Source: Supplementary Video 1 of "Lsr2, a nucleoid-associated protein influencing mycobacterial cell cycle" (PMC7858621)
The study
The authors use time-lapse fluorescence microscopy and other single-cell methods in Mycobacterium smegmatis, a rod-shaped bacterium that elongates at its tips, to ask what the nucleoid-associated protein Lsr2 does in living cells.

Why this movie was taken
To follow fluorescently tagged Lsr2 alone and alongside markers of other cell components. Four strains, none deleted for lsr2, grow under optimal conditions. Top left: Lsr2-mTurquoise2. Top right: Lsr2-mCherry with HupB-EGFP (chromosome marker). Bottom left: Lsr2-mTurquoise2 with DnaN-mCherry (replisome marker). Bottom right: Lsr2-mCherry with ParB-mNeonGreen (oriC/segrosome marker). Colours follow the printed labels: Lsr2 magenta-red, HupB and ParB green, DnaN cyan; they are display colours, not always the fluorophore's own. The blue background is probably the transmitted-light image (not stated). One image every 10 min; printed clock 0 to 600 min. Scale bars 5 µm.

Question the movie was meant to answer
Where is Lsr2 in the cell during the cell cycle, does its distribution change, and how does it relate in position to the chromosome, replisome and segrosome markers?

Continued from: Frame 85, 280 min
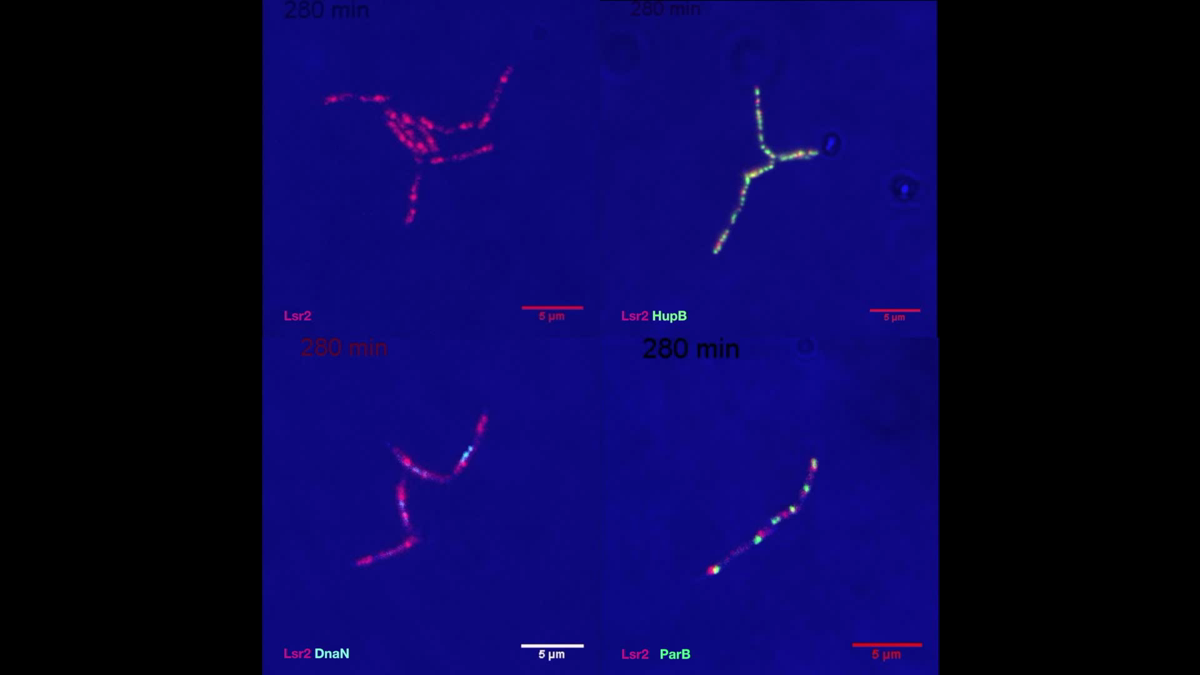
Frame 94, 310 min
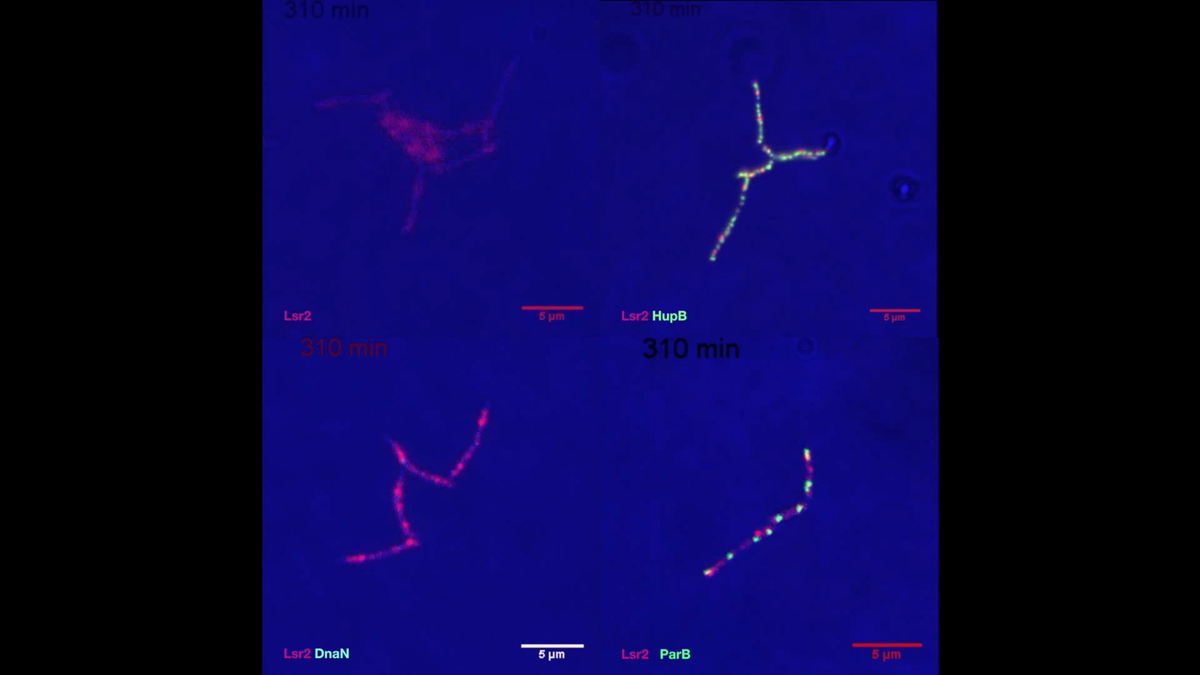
The cells have probably finished their second replication round in the DnaN strain, while the slower half of the ParB strain finally separates its origins. DnaN loses its last compact foci, in the outer upper unit, by 290 min. It stays diffuse at 300-310 min while Lsr2 clusters are crisp, which argues against a focus shift and supports termination in all four units. Lsr2 now forms several clusters per unit, possibly on separating sister chromosomes.

In the ParB strain, the lower outer segrosome splits by 300 min, and its foci move from about 1 to 1.9 µm apart in 10 min. The inner one splits by 310 min. Both lag the upper half by about 50 min, in the same order. The upper half bends sharply between its two origin pairs, probably as sisters part, each carrying two origins.

HupB-marked DNA and Lsr2 extend past the second bend in the longer chain, suggesting a sister pole growing past its neighbour. The Lsr2-only strain blurs and dims at 310 min, probably from focus loss.

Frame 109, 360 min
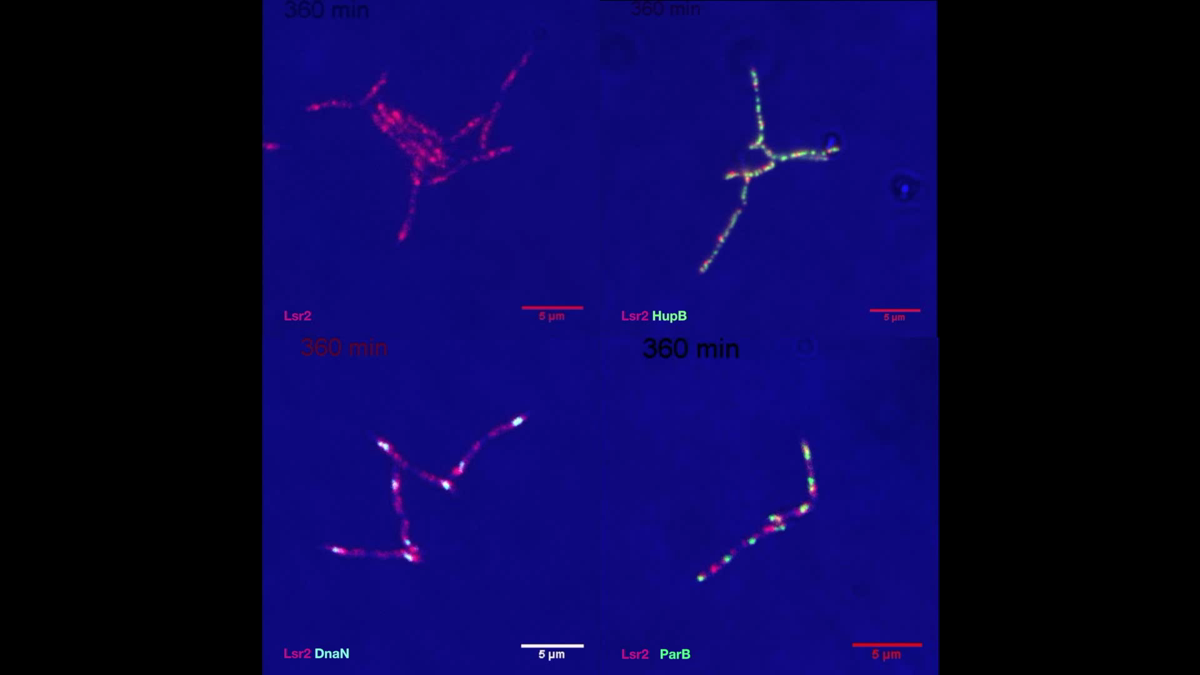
The cells in the DnaN strain start a third replication round, now in all four units. Clamp foci appear in three units at 320 min, and by 330 min every unit has one near each end, eight in all, as expected if each holds two finished chromosomes. Initiations near 10, 160-170 and 320-330 min put rounds about 150-160 min apart, with roughly 30 min of diffuse clamp between them. The new replisomes lie on or beside Lsr2 clusters, as in earlier rounds, while other clusters remain between them. By 360 min some foci elongate, probably as forks start to separate. The outer upper unit bends between its foci, possibly another division.

In the ParB strain, the two halves slide past each other, their inner segrosomes ending side by side, strong evidence that they were separate sisters.

HupB-marked poles carrying Lsr2 likewise grow past the chain's bends. The Lsr2-only strain regains crisp clusters, confirming focus loss at 310 min, and an outer cell swings out into a V.

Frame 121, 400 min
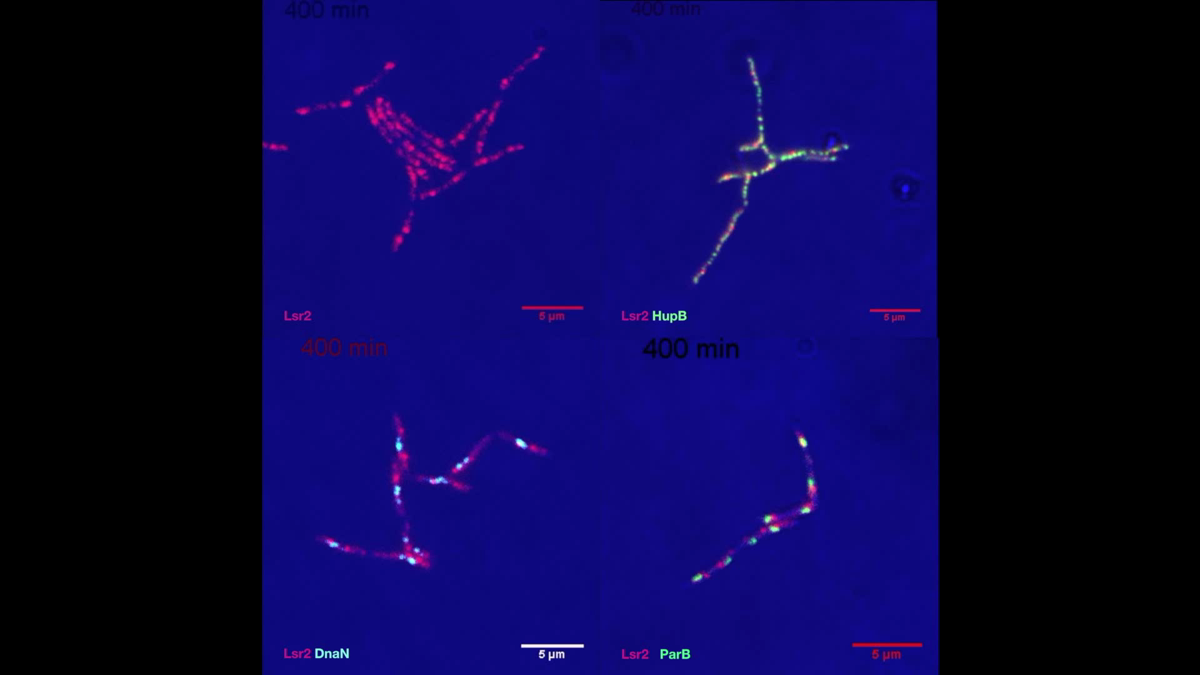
The cells pass through another division while their third replication round is still running. In the DnaN strain, the outer upper unit's curve sharpens into a bend by 400 min, supporting the division I suspected at 360 min. The inner upper unit breaks earlier: it kinks at an Lsr2-poor gap by about 370 min, and by 390 min its two parts lie almost at right angles. Replisomes lie on both sides of each bend, so apparent daughters again inherit chromosomes being copied. The lower units show no comparable break.

Replisomes also sit deeper in the cells: at two upper poles the distance from clamp to tip grows from just under 1 to just over 2 µm, with Lsr2 filling the poleward stretch. Tip growth and inward replisome movement probably both contribute. Several foci become doublets, probably as forks separate.

HupB-marked poles lengthen by about 1 µm in 40 min, with both HupB and Lsr2 reaching into the new space. ParB shows no clear new splitting. In the Lsr2-only strain, packed cells resolve into parallel strings of clusters, partly through sharper focus.

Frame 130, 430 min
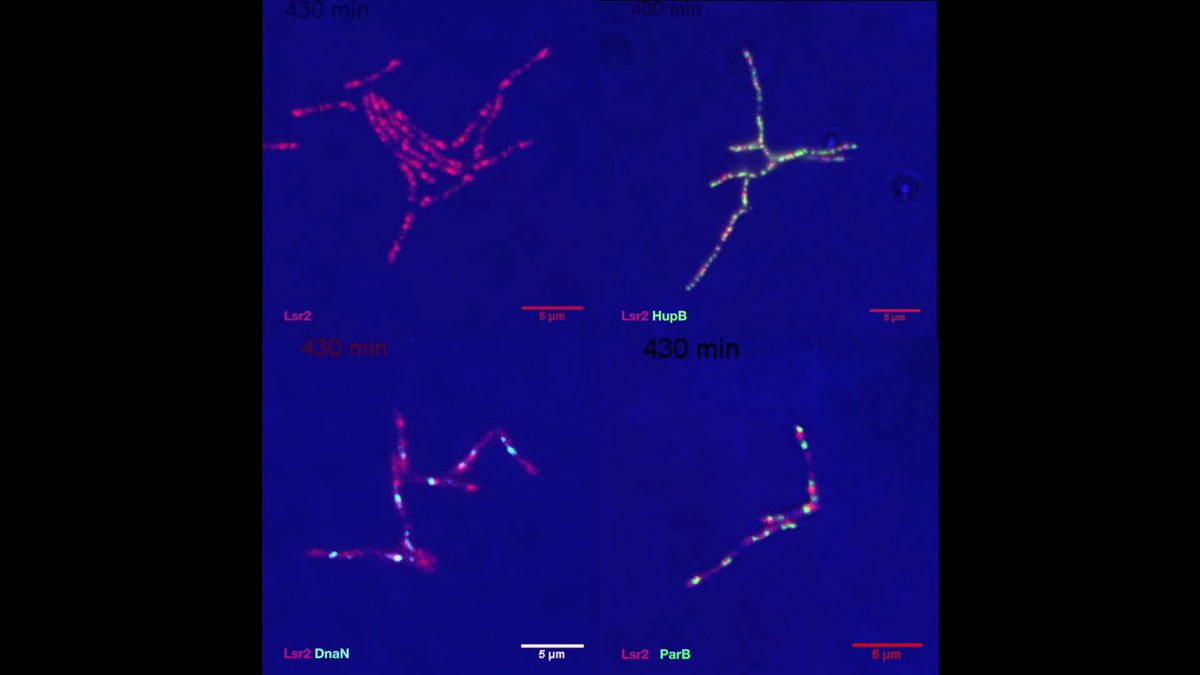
The cells push their third replication round toward its end and complete earlier divisions. In the DnaN strain, the outer upper unit folds progressively, its outer cell swinging about 25° over 30 min, strong support for the suspected division. Clamp rows and doublets in several cells contract to single compact foci, while other cells keep only weak clamp signal among Lsr2 clusters. Sister replisomes probably converge as forks approach the terminus, as before termination in the first round, but the clamp is not yet diffuse everywhere.

In the ParB strain, the uppermost cell separates both of its origins together. Its tip segrosome forms two foci about 1.2 µm apart and its inner one, beside the bend, forms two about 1.1 µm apart, each pair with Lsr2 between. This comes some 180 min after the last split there. Several segrosomes among the middle cells also look doubled, by less than 1 µm.

In the Lsr2-only strain, the V's arms detach and their inner ends slide past each other, confirming separate sisters. HupB-marked poles advance 0.5-1 µm, with DNA and Lsr2 following.

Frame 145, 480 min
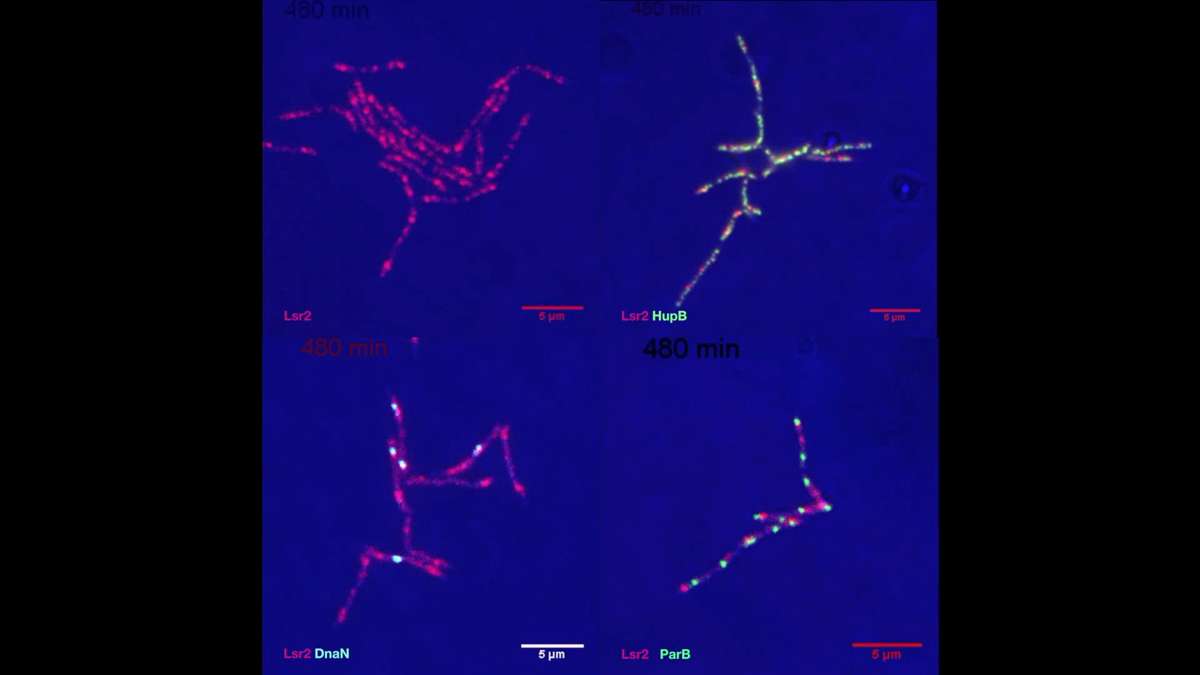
The cells in the DnaN strain mostly end their third replication round, and some begin a fourth. Most clamp foci fade by 450 min while Lsr2 clusters remain, fitting termination about 120 min after initiation. New foci appear in the upper vertical cells from 460 min. The lower-hinge focus never disappears and a slanted cell keeps a weaker one, so these replisomes probably still belong to the third round. The lower outer arm snaps into a bend by 440 min, so that half divides later than the upper one.

In the ParB strain, the upper half separates all four of its origins within about 20 min. The tip pair moves from about 1.2 to 2.4 µm apart within 10 min, and the pair inside the bend stays apart. The neighbouring cell's origins split by 440-450 min, with Lsr2 still between most pairs. In the lower half one origin follows by 470-480 min, again lagging.

Most HupB-marked tips advance about 1-1.5 µm, and a sister pole carrying DNA and Lsr2 emerges past the lower bend. In one of two side-by-side cells, Lsr2 brightens while HupB stays weak, raising their displayed ratio from about 1.2 to 1.7. In the Lsr2-only strain, an outer cell snaps sideways by 450 min, probably another division.

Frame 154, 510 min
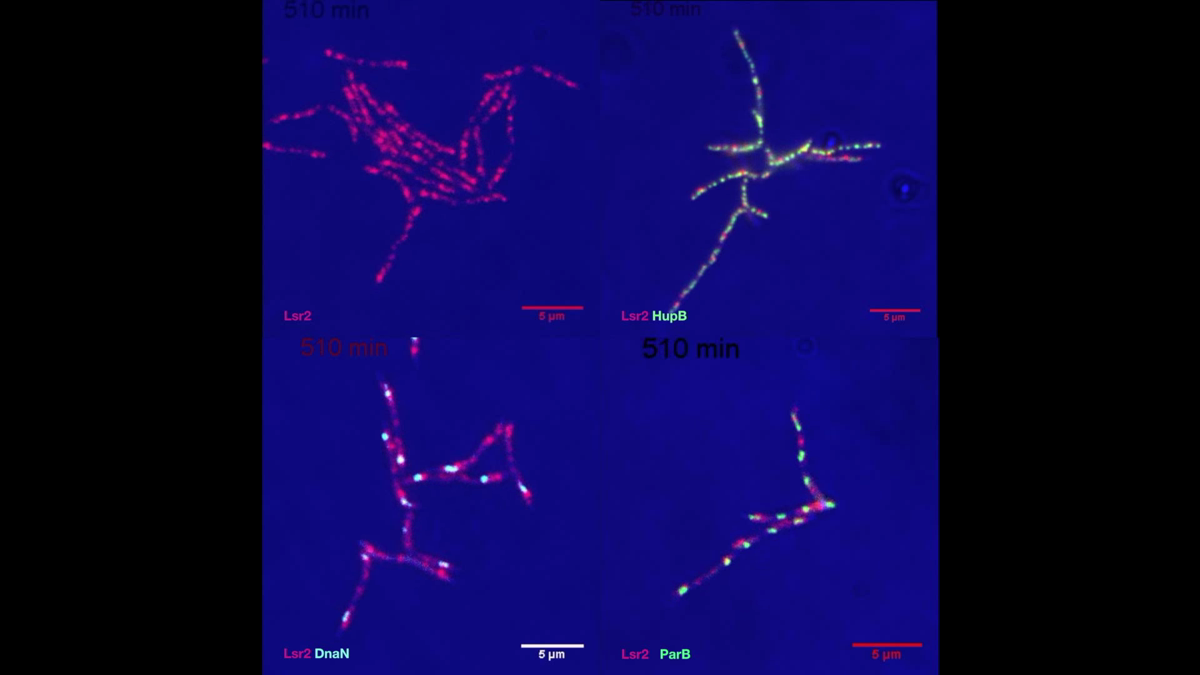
The cells in the DnaN strain launch their fourth replication round in a spreading wave. After the upper vertical cells, clamp foci appear by 490 min in the connecting vertical cell, at the slanted cell's inner end and in the outermost arm. The horizontal cell gains one near each end by 500 min, suggesting two chromosomes, and the lower outer arm follows by 510 min, so the later-dividing half also initiates late. The slanted cell's older focus and the lower-hinge one fade instead, probably as the last third-round replisomes finish about 160 min after they formed. New foci lie beside or over Lsr2 clusters, but the apex keeps Lsr2 without a clamp focus.

In the ParB strain, the lower outer segrosome moves about 1 µm poleward to the tip, past the former position of the Lsr2 cluster. The uppermost only stretches.

In the Lsr2-only strain, a long arm that was already curved at 480 min bends further by 500 min, probably at a division. HupB-marked tips extend by up to about 1 µm, with HupB and Lsr2 both following.

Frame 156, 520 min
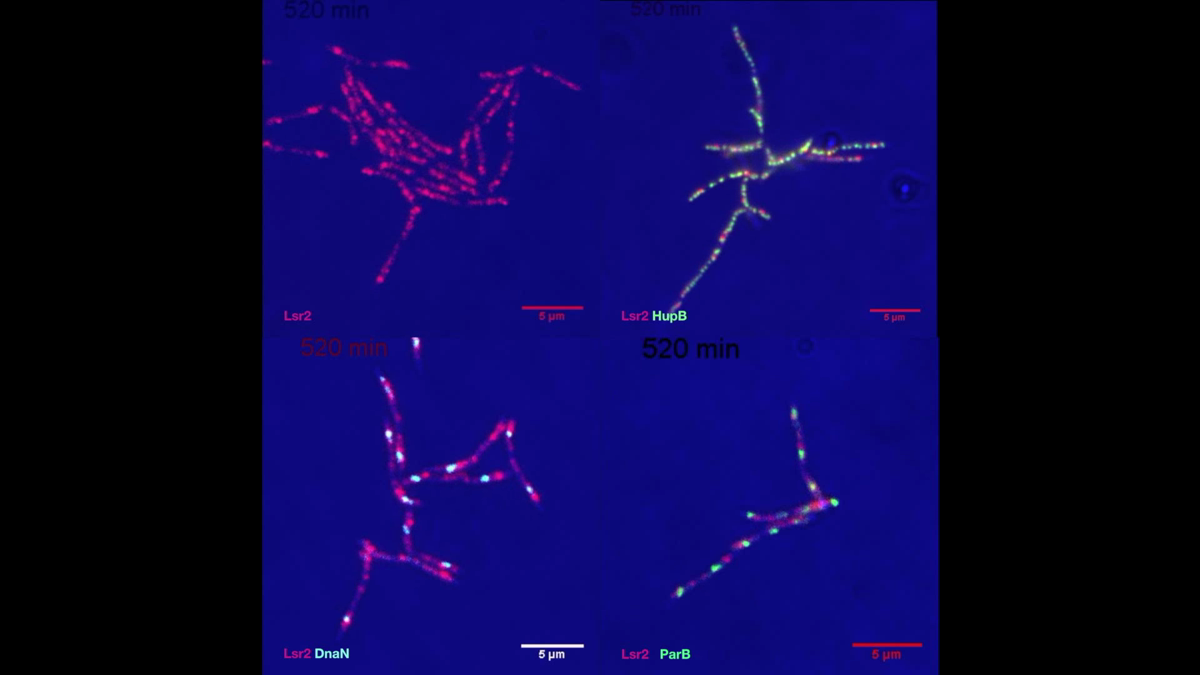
The cells in the ParB strain reposition their origins while Lsr2 largely stays behind. In the lower outer arm, the inner segrosome sat on an Lsr2 cluster at 510 min, then moves about 1 µm toward the outer pole and leaves that cluster in place. This shows directly that Lsr2 is not anchored to oriC. The uppermost segrosome contracts from a stretched shape to a compact focus and moves about 0.7 µm into the tip, replacing Lsr2 there, so its stretching was not a split. ParA probably pulls these segrosomes. Several ParB foci among the crowded inner cells dim, possibly through focus.

In the DnaN strain, the initiation wave reaches the apex: a compact clamp focus appears beside its Lsr2 in the outermost arm. That arm now has a focus near each end, suggesting a second chromosome has begun replication up to 30 min after the first. Most other foci persist.

HupB-marked tips advance only a few tenths of a micrometre, and the Lsr2-only strain shows no clear change.

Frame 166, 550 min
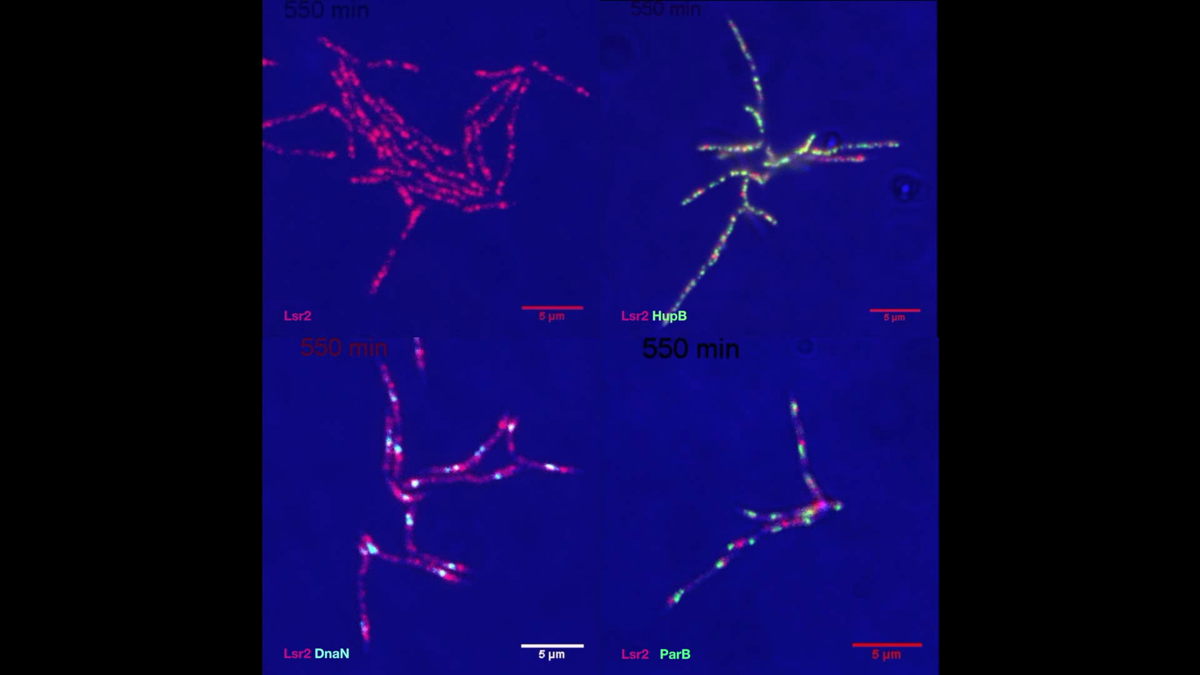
The cells in the DnaN strain complete their staggered fourth initiation while earlier replisomes move into later stages. By 530 min clamp foci form on both sides of the lower hinge and in the lower of two parallel cells, each beside Lsr2, about 70 min after the first of the wave. In the slanted cell, one focus gives way to two about 2.5-3 µm apart by 540 min, through replisome separation or another initiation; both become weak rows by 550 min.

The outermost arm bends sharply and its outer half swings about 50°, mostly after 530 min. Division is likely, but the horizontal cell's tip contacts the bend and could push it.

In the ParB strain, a lower-arm segrosome resolves into foci about 1.5 µm apart with Lsr2 between them, probably a copied origin separating. ParB brightens again among crowded cells, supporting focus as the earlier cause of dimming.

Several HupB-marked tips advance about 1-1.5 µm, with DNA and Lsr2 following. The Lsr2-rich cell is an exception: its nucleoid tip hardly advances, and its displayed Lsr2-to-HupB ratio reaches about 2, while other cells stay near 0.8-1.0. Its chromosome may have changed state, though a tilt out of focus could contribute.

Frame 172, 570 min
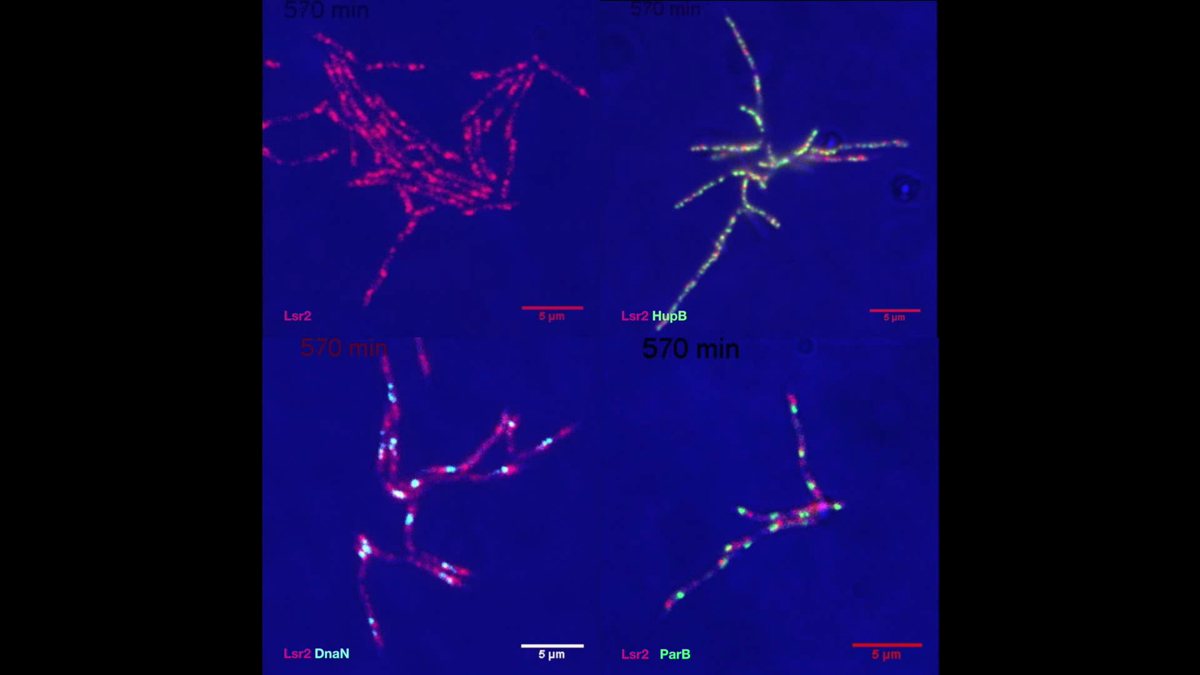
The cells in the DnaN strain move their fourth replication round into its next stage. Clamp foci in the outermost arm, both short parallel cells and the lower hinge open into doublets or small groups, probably as sister replisomes separate. Lsr2 clusters still border them. The slanted cell instead loses its upper clamp row by 560 min and keeps one compact focus at the other end, so its two foci were probably different replisomes, one of which finished or merged.

The outermost arm's outer half swings another 35-40° in the same direction, leaving little Lsr2 at the bend. This favours division, although the horizontal cell's tip could still be pushing.

In the ParB strain, both terminal segrosomes end up slightly inward with Lsr2 poleward of them. The lower one now sits about 1 µm from its cluster, so Lsr2's displacement from the upper tip at 520 min was temporary.

Most HupB-marked tips advance 0.5-1 µm, with HupB and Lsr2 following. In the Lsr2-rich cell, a faint transmitted-light outline runs about 1.5 µm past the end of the DNA, so its pole may be growing without chromosome behind it, or tilting out of focus.

